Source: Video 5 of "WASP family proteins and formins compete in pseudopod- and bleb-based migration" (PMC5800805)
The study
The authors make Dictyostelium discoideum mutants lacking SCAR/WAVE, WASP or both (two proteins that activate the actin-nucleating Arp2/3 complex), and later also a formin, and test how the cells protrude and migrate.

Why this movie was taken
It belongs to the comparison of chemotaxis in control, single-mutant and double-mutant cells. The video list assigns it to scar/wasp double mutants: the wasA gene is disrupted, and SCAR, expressed from a doxycycline-dependent promoter, is shut off by removing doxycycline 48 h before the experiment. Growing cells are placed in a well beside an agarose bridge, with the chemoattractant folate in a well on the other side; in the matching track plots folate is to the right. Single panel, apparently phase-contrast, no fluorescent marker. No labels, clock or scale bar in the frames shown; frame interval and scale are not given. It is unsure whether the same genotype is shown throughout; the first and last frames appear to show the same field.

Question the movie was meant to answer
How do cells lacking both SCAR and WASP behave, in shape and movement, in a folate gradient under agarose?

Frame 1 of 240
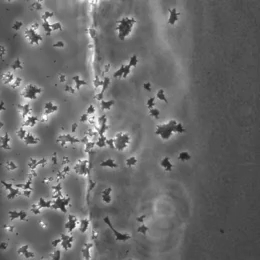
Growing Dictyostelium amoebae hunt bacteria by sensing folate through a G-protein-coupled receptor and biasing their protrusions toward its source. In normal cells, SCAR/WAVE switches on Arp2/3, which builds the branched actin that pushes out broad pseudopods; WASP also activates Arp2/3 and is best known for its work at clathrin pits and, in some settings, at the rear. Myosin II contracts the back, and cells may also advance by pressure-driven blebs, especially when squeezed under agarose. The experiment asks what shape and movement remain once both activators are gone.

Here the cells already look abnormal. Nearly all bristle with short, pointed projections around most of their outline, and few show a smooth, broad leading pseudopod or a clear front and rear. The spikes are probably filopodia-like, formin-built actin bundles, or adhesions left behind as the edge retracts; a still cannot separate these. Sizes vary greatly, and the largest bodies may be multinucleate cells that failed to divide or tight clusters. One cell is drawn into two bodies joined by a thin strand, either a stalled division or a stuck tail.

Most cells crowd the well, but some lie beyond the agarose edge, darker and less haloed, as expected for flattened cells. So some entry has already occurred, while the region nearer folate is almost empty.

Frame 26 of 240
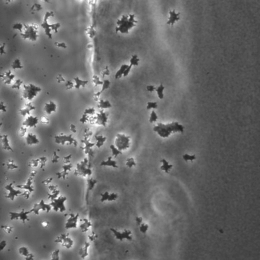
These cells keep remodelling their edges but convert little of it into travel. Around most bodies the spikes change number and position while the cell stays within about its own length, so actin assembly and contraction evidently continue without SCAR and WASP. What seems missing is a broad protrusion that persists and pulls the body along; short spikes pushing in many directions would largely cancel out. Beneath the agarose, one small cell does creep about a body length around the flank of the large rounded cell, more across the gradient than along it. One of the foremost cells lengthens and shifts slightly toward folate, but other neighbours mostly reshape or swivel, and the population's front has hardly advanced. That is too little to judge whether they read the gradient.

The two-bodied cell now settles toward a single, stubby body: its far end is progressively drawn in along the strand. This favours a stuck tail, probably hauled in by myosin II, though a failed division collapsing back remains possible. The large rounded cell has lost much of its spikiness, so these projections are not permanent.

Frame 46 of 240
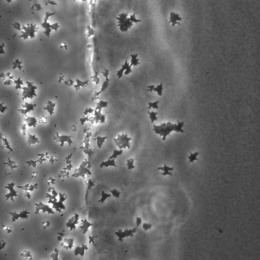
The cells go on making and withdrawing spikes without turning them into sustained travel. The large rounded cell that had lost much of its spikiness bristles again, and the long, large body nearest the front also grows a more jagged outline. Spike formation therefore rises and falls within one cell, probably as actin assembly at the edge competes with myosin-driven retraction.

Spreading is reversible too: two bright, rounded cells in the well flatten into small stars, while another small one rounds up, so adhesion and actin remodelling still work.

Beneath the agarose, a two-lobed body narrows and pulls into two pieces that move apart. They may be touching cells separating, or a large cell tearing in two by traction, which adherent *Dictyostelium* can do. The foremost cell and one farther back, whose tail shortens, edge slightly toward folate, but most neighbours pivot in place, so directional sensing remains untested.

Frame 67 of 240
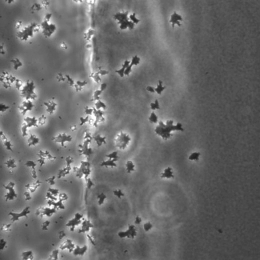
These cells still contract and reshape strongly, but contraction mostly gathers a body up rather than moving it on. Beneath the agarose, the long body farthest down the field draws in its trailing end and bunches up, while its leading end makes no matching advance. Another cell swaps long, thin arms for a compact, spiky outline almost in place. Myosin II probably powers this retraction; what is missing is a lasting front to turn it into a step forward. In other work, cells lacking only SCAR still migrate, using WASP-driven pseudopods or blebs, so near-stalling here fits loss of both activators.

The foremost cell becomes smoother and blunter but barely advances, so shedding spikes does not by itself restore travel. The large rounded cell stays spiky and anchored.

Two neighbours nearer the well drift farther apart, one moving away from folate, whereas another pair draws closer together. With displacements this small and mixed, no collective bias toward folate is evident.

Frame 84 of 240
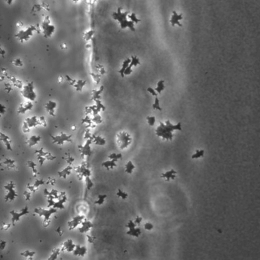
Protrusion and retraction can occasionally be combined into a small step, but the cells do not repeat it often enough to travel. Beneath the agarose, the long body farthest down the field finishes drawing in its trailing arm, and this time its opposite side also edges toward folate. The previous note's picture of gathering without advance was therefore partly an early stage of a slow step. The foremost cell also gains a fraction of its length toward folate, and its blunt outline becomes lobed and pointed again, so its smooth state did not last.

Most other cells spend their effort in place. One in the well stretches spiky arms from opposite ends, a probable tug-of-war that leaves its centre almost still. A small cell beside the large, many-lobed body backs away from both it and folate, while neighbours turn or elongate. A few forward shifts could reflect folate sensing, but could equally be chance among such weakly polarized cells.

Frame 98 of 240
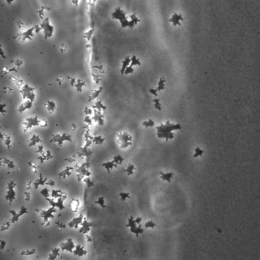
Adhesion still works in these cells, but gaining a grip does not give them a direction. A bright, rounded body floating near the agarose edge settles into the focal plane early in the interval, landing slightly farther from folate; it becomes irregular in outline but stays thick. Several small, rounded cells in the well dim and spread into little stars, so the machinery for attachment and spiky outgrowth remains available.

Beneath the agarose, edges continue to turn over with little displacement. The foremost cell shortens into a compact star without moving its leading tip forward, and the smooth little cell low in the field regrows spikes. The small cell behind the large, many-lobed body stretches sideways, while that body reshapes its lobes and stays anchored. Another cell nearby draws in side arms and shifts slightly away from folate. The small steps seen earlier have therefore not built into sustained movement, probably because no protrusion stays dominant long enough; gradient sensing itself remains untested.

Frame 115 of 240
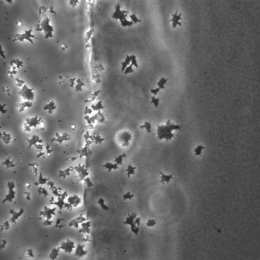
These cells can switch between spread and rounded states, but the change still does not give them a front. The bright body that settled beside the agarose, still thick earlier, now flattens over the interval into a darker, lobed shape, so attachment is slow but works. Meanwhile, a small cell farther back in the well rounds into a bright sphere and stays that way.

Spikiness also cycles again: the large rounded cell loses many projections, while a cell toward the front thins into a star with long, fine spikes. Beneath the agarose near the edge, a small cell draws in its side arms and becomes a smoother, dumbbell-shaped bar, yet it shifts only slightly toward folate, as does a neighbour. Elongation and spike loss therefore do not suffice for sustained travel; probably no one site keeps polymerising actin long enough. The foremost cell compacts without advancing, and the small cell behind the large, many-lobed body becomes more branched and slips slightly backward, so no shared directional bias emerges.

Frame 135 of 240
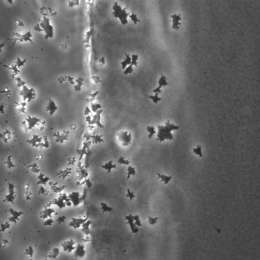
Contacts between these cells break and re-form, and smooth outlines soon give way to spikes, yet neither gives the cells a direction. Beneath the agarose, the dumbbell-shaped bar near the edge and the smooth little cell low in the field both regrow points, so smoothness again looks like a passing phase. A touching pair near the edge separates, and the foremost cell draws itself into a wedge without advancing.

The largest change of form is in the big body at the top of the field: the bridge to its folate-side arm thins and gives way, leaving a small, spiky piece beside a more compact mass. Tearing by traction, a late division or release of a cell stuck to it would all look like this.

The clearest displacement comes from the small cell behind the large, many-lobed body: it reverses its earlier retreat and moves about half its length toward that body. The move is partly toward folate but also sideways, so chance drift or traction from an unseen thin contact could explain it.

In the well, a spiky cluster gathers together and leaves behind a small piece that rounds up, either a detached cell or a torn-off fragment. Contractility and adhesion persist; a lasting front still does not.

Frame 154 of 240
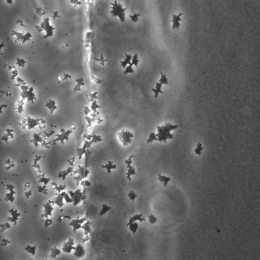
Contact seems to give these cells something to shorten against, but the resulting moves point toward neighbours rather than toward folate. Beneath the agarose, the last star in a short chain of three bodies draws in its far arms and gathers up by about a body length against its partners. Nearer the edge, one cell elongates until it joins the cell beside it end to end. The small cell behind the large, many-lobed body slides sideways and touches it, so its earlier advance was probably not steering toward folate. Adhesive contacts plus myosin-driven shortening could explain all three, though chance meetings remain possible.

The small piece released by the big body at the top moves clear of it and keeps reshaping its spikes, so it has a working cytoskeleton.

In the well, a small rounded cell spreads early into a star and joins a chain, while a pale, spiky cell darkens and elongates as it flattens. A cluster beside it reaches out, then leaves a small, jagged piece between them, either a released cell or a fragment.

The large rounded cell regrows spikes, and the foremost cell turns from wedge to compact star without advancing.

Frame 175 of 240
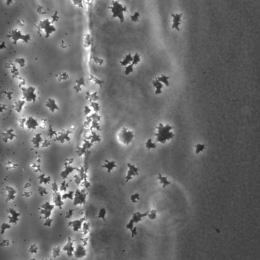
Contacts between these cells now go both ways, some failing and some tightening, but gripping a neighbour does not stabilise a front. Beneath the agarose, the large, many-lobed body withdraws its folate-side arm and gathers into a compact, spiky mass while the small cell behind it pulls free and keeps sliding sideways along its flank. Retracting its most folate-directed extension argues against steady steering, and myosin II probably does the pulling. Lower down, an arched body straightens and reaches an arm to the smooth little cell, while a small star becomes distinct at its other end. The two cells nearer the edge that had joined end to end press together into what looks like one broad star, so apparent single bodies here can be two.

The foremost cell becomes a wedge pointing toward folate, but advances only slightly; it held a wedge before without travelling.

In the well, the jagged piece left between two clusters stretches into a bridge, then contracts into a star beside one of them. It therefore has a working cytoskeleton, favouring a living cell, though a fragment could behave similarly. Two small, pale neighbours that had been touching draw apart. The large rounded cell smooths again.

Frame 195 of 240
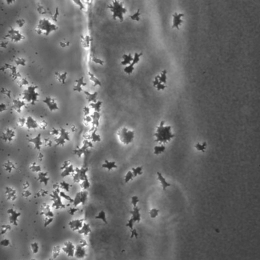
One cell now sustains a slow shift, but still without a persistent broad front. The small cell behind the large, many-lobed body continues the slide it had begun along that body's flank, creeps about a further body length, now more toward folate than sideways, and ends tucked beside it. Because it stays close to its neighbour, contact or an unseen thin tether may guide it as well as folate. The larger body stays anchored, sending a new spike sideways to the gradient.

The foremost cell loses its wedge and becomes a branched star with almost no advance, so that wedge was again not a committed front. Lower down, the straightened body withdraws the arm it had reached to the smooth little cell and extends across the gradient until it meets another. Nearby, the two cells that had pressed together into one broad star begin to part again, a contact coming undone rather than a division.

In the well, some cells flatten and darken while others turn pale, probably loosening and thickening. Adhesion evidently cycles in both directions, so lack of grip alone is unlikely to explain the stalling.

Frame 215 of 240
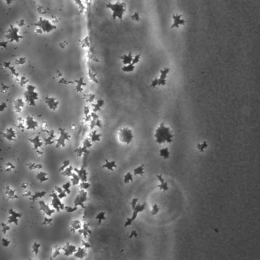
The small cell beside the large, many-lobed body continues its slow shift, moving about half its length obliquely toward folate as it compacts into a star. It now opens a gap from its neighbour, which weakens the earlier suggestion that contact or a tether guided it. It has kept moving in much the same sense for several intervals, the most persistent travel here so far, but a single cell is too little to establish steering, and it shows no broad front. The foremost cell merely reshapes, with negligible advance.

The chain lower down shows contraction and extension working together: its middle body thins into a long stalk pointing away from folate and pushes a lobe back toward the smooth little cell, while the lowest cell draws up and is left separate. The pair that had been pressed together parts fully into two compact stars, each still able to remodel.

In the well, a pale cell flattens into a dark, jagged body, while small cells beside it stay rounded. Adhesion and probably myosin-driven contraction keep cycling, but opposing pulls still do not produce a persistent leading edge.

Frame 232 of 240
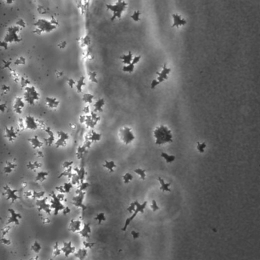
The small cell beside the large, many-lobed body now comes closest to normal polarity. It stretches from a compact shape into a smoother bar, pushes a blunt lobe obliquely away from its neighbour, and keeps a tapered end behind. Its centre shifts about half a body length, partly toward folate and partly sideways, and the gap widens, further weakening the tether idea. The blunt lobe could be a bleb, residual Arp2/3-driven actin or another actin network; this contrast cannot separate them. The large body draws in its sideways spike and stays anchored.

Elsewhere, opposing extension still dominates. The stalked body in the lower chain lengthens at both ends, one lobe reaching toward the small cell on its folate side and the other away, so it gains span without travelling. The lowest cell compacts, and the foremost cell reshapes without advance.

In the well, a pale, spiky cell flattens into a dark star, and a thin bridge retracts into another. One polarised cell is still no evidence of population chemotaxis.

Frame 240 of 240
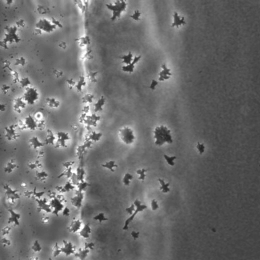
The most polarised cell does not hold its axis. Beside the large, many-lobed body, it draws in its tapered rear and pushes out a new lobe away from that neighbour, turning the smooth bar into a three-pointed wedge. Its centre gains only a fraction of its length, so the blunt lobe never became a lasting front; probably two protrusions now compete.

Farther up the field, the cells that had bunched together from a chain come apart again: their junction thins and a small body is left behind. Because these bodies were separate before they bunched, a broken contact is likelier than tearing. The stalked body draws in both ends slightly, while the foremost cell compacts in place.

In the well, a rounded, floating body travels several cell diameters across the gradient in this short interval without spreading, so fluid carries it; crawling neighbours merely flatten or pale.

By the end, actin turnover, adhesion and probably myosin contraction all still work, but very little has migrated: the polarised small cell ends four to five body lengths from where it began, mostly sideways, and most others far less. This fits loss of both Arp2/3 activators, though with so little travel the movie cannot say whether these cells sense folate.

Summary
*Dictyostelium* normally travels toward folate by maintaining a broad, Arp2/3-built pseudopod while myosin II retracts the rear. Times are frame numbers because no interval is given. At frame 1 most cells already bristled with spikes in many directions and few had a clear front. Edges kept remodelling throughout, and the large rounded cell under the agarose alternated between spiky (1, 46, 154) and smoother (26–36, 115, 175) while hardly moving. Contraction also worked: the two-bodied cell gathered into one mass between frames 1 and 84, probably through myosin II. In the well, cells spread and rounded up repeatedly. The foremost cell gained about one and a half body lengths toward folate, most of it before frame 84. The farthest traveller was a small cell that, after a slow start, worked its way around a large neighbour and then away from it (115–240), briefly becoming polarised near frame 232 before splitting its front; it ended four to five body lengths from its start, mostly sideways. The region nearer folate remained almost empty. Actin turnover, adhesion and contraction persisted, but combined into sustained travel in only this one cell.

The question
The movie answers the question clearly for shape and movement, and not for sensing. Cells assigned to loss of both SCAR and WASP are spiky, variable in size and poorly polarised, and almost none travels far; frames 1, 67, 135 and 240 show this. Of ten bodies beneath the agarose followed from first to last frame, six ended nearer folate and four farther away, including the large many-lobed one. Their typical shift along the gradient was only about half a body length, smaller than their shift across it. The foremost cell (1–84) and the small cell (115–240) are the main exceptions; the agarose itself slipped slightly the other way, so it did not carry them toward folate. A weak bias is possible but not shown, and near-stalling does not prove that cells cannot detect folate. In a companion movie, *wasA* single mutants carry broad fronts and cross much of their field, so loss of WASP alone does not produce this state. Later work describes cells without SCAR and with inactive WASP as making spiky protrusions that cannot move the cell, closely resembling cells lacking both (PMC6926487). Attributing the stall to the double loss still needs matched controls, a SCAR-only mutant and confirmation of this field's genotype.

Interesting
1. *Spikes come and go within one cell (1, 26–36, 46, 115, 154, 175).* Another actin nucleator, probably a formin, may dominate the edge at times, although some spikes could be retraction remnants. The cycling is clear; its cause is a guess. Image F-actin with a tagged formin, then remove that formin.

2. *Confinement does not rescue travel.* Cells under agarose often move by blebs, yet no sustained bleb-like advance appears, even when outlines smooth (115). Abundant cortical actin bundles might hinder blebbing. I am moderately sure of the stalling, but brief blebs could be missed here. Image membrane and cortex rapidly while varying agarose stiffness.

3. *Sizes vary widely, and a large body sheds a piece (115–145).* The big body at the top loses its folate-side arm, which lives on as a separate spiky star to frame 240. Cytokinesis may fail and large cells may later tear by traction, but other separations (195–215, 232–240) are cells that had earlier been seen to come together, so this too could be a stuck neighbour leaving. I have low confidence in tearing. Label nuclei and membrane, follow lineages, and inhibit myosin II.

